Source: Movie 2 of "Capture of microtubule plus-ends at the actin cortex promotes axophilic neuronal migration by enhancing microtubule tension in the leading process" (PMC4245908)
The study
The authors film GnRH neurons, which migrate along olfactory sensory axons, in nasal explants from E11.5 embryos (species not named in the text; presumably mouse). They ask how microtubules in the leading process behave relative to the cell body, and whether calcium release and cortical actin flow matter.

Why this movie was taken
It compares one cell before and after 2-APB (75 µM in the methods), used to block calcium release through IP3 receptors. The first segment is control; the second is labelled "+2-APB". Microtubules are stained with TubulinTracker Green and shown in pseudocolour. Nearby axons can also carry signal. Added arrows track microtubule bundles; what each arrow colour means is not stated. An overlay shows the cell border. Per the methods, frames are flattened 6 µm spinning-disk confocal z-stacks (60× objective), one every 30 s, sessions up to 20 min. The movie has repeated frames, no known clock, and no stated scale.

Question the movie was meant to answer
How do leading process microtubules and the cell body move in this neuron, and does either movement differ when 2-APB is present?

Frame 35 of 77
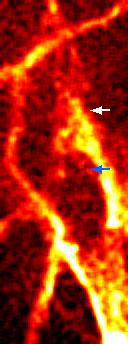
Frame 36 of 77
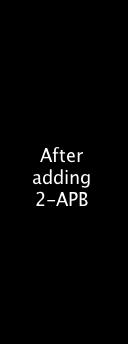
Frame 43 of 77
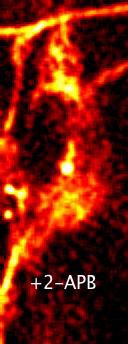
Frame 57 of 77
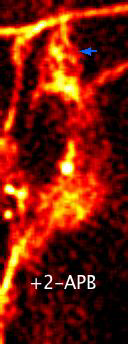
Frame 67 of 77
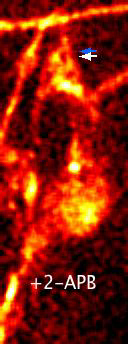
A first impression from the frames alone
The neuron kept closing on the crossing neurite during the gap, so arrival at a junction could explain the stall. Seen: the distance from nuclear front to crossing neurite is clearly shorter in the first treated image than in the last control image, by nearly half a nuclear length, and only a short process remains. Part of this could be movement of the neurite. Inference: the soma probably kept advancing during the hidden interval, possibly even after drug addition, and the treated recording may begin as the cell reaches an obstacle or decision point. Pausing at axon crossings would then mimic a drug-induced stall.

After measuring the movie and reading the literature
Hidden advance before the drug-treated pause
In one filmed cell, a migrating neuron ended up about 3.5 micrometres closer to a nerve fibre across its path during an unfilmed gap and then stood still, but the film cannot show whether the drug, the fibre or an ordinary pause stopped it.

What caused this cell's halt cannot be tested here: the series across drug addition, a no-drug second segment, and speeds near crossings in other cells are not available. Only one cell is filmed, and the other movie holds no cells.

A GnRH neuron crawls toward a neurite lying across its leading process. The first reader saw that it is much nearer that neurite when the 2-APB segment opens than when the control ends. That is right. The gap from nuclear front to neurite shrinks from 204 to 121 px in the control frames, is 77 px in the first treated image, and stays at 74-79 px. The hidden loss, 44 px or about 3.5 um, is 0.43-0.48 of a nuclear length. Every tracker and column combination agrees on a loss, 36-47 px. The tracker followed a synthetic movement, so the treated standstill is measurable. The scale is inferred from Figure 3A.

Not all of the closing need be soma movement. The neurite supplied 29% of it in control and rotates across the gap; olfactory axon junctions are known to shift. Some soma advance remains likely, and 5-10 minutes at control pace would suffice. Whether it came before or after the drug is unknown.

The junction idea has mixed support. For it: the cell decelerated over its last three control windows, 67 to 34 to 19 um/h, as the gap fell from 13 to 10 um, and the pictured untreated paused cell also lies below a junction. Against it: the cell also crept at 7-16 um/h when farthest away, its process already extended past the neurite, and about 6 um remain.

The drug remains the leading cause at about 55%. All five treated windows are slower than all five control windows, and most points from the paper's seven neurons show slower somata after 2-APB. But about 8 of 35 show faster ones, and a regression between two changes does not time a halt. An ordinary saltatory pause (25%), the crossing (12%) and imaging damage or focus (8%) stay open. Microtubule reversal cannot separate them, since untreated pauses show it too.

The paper, with all four figures opened, shows this cell's stop but not its distance to the crossing or the length of the interval. Two key earlier papers could not be opened. What is left as new is small: a measured hidden change in one cell, and the caution that this movie cannot date its halt.

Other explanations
1. Ordinary saltatory pause falling in the treated run: about 25%. For: control speed varied ninefold in 10 min, down to 7 um/h; saltatory movement is documented for these neurons. Against: no control window was as still as the treated ones, though only five exist.
2. Nearness to the crossing or lack of space: about 12%. For: deceleration over the last three control windows; constant 6.2 um gap afterwards; the one pictured spontaneously paused cell (Figure 2C) also sits under a neurite junction, roughly 10-13 um ahead by eye. Against: a slow phase at the largest gaps (15-16 um), no contact, leading process already past the neurite. A migrating cell in Figure 1A has a thin neurite beside its process, a weak counterexample.
3. Light damage, dye or focus change: about 8%. For: signal under the neurite fades from 216 to 57 above background in the treated run, background also rising. Against: the nuclear front stays sharp.
Microtubule reversal does not discriminate between these: the paper shows it in spontaneous pauses too.

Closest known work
Nearest opened paper: PMC4245908 (source). Same: this cell stops under 2-APB, and untreated cells pause with the same microtubule reversal. Left as new: only the measured loss of distance across the gap in one cell, and that the stop cannot be timed from the movie.
PMC6637222 (review, opened at passages): saltatory GnRH migration in explants, 12-16 um/h, and the 2-APB work; no pausing at axon crossings in the passages read.
PMC5478281 (opened at passages): axon junctions shift by zippering in mouse olfactory explants. Same: moving landmark. Differs: axon shafts, not migrating neurons, in the passages read.
PMC4482508, PMC6521704 (opened at passages): GnRH explant biology and migration assays; no crossing analysis seen.
PMC3724331 and PMC3533389: most relevant prior work, could not be opened, so they may already treat pauses or crossings.
Searches showed no title or opening on GnRH neurons pausing at crossings.

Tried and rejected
First front tracker with a heavy step penalty gave staircase traces; replaced and checked with a synthetic shift. First neurite tracker jumped to a bundle in treated frames. Aligning the segments on the right oblique neurite or side branch: identities across the gap not secure; the side-branch track was noisy. Signal above the neurite as a test of process retraction: inconclusive. My earlier use of the 7-neuron regression as strong evidence for a drug halt was too strong: about 8 of 35 points show faster soma, so I cut the drug from 65% to 55%. My earlier statement that speed did not fall with distance was incomplete: it fell over the last three control windows.

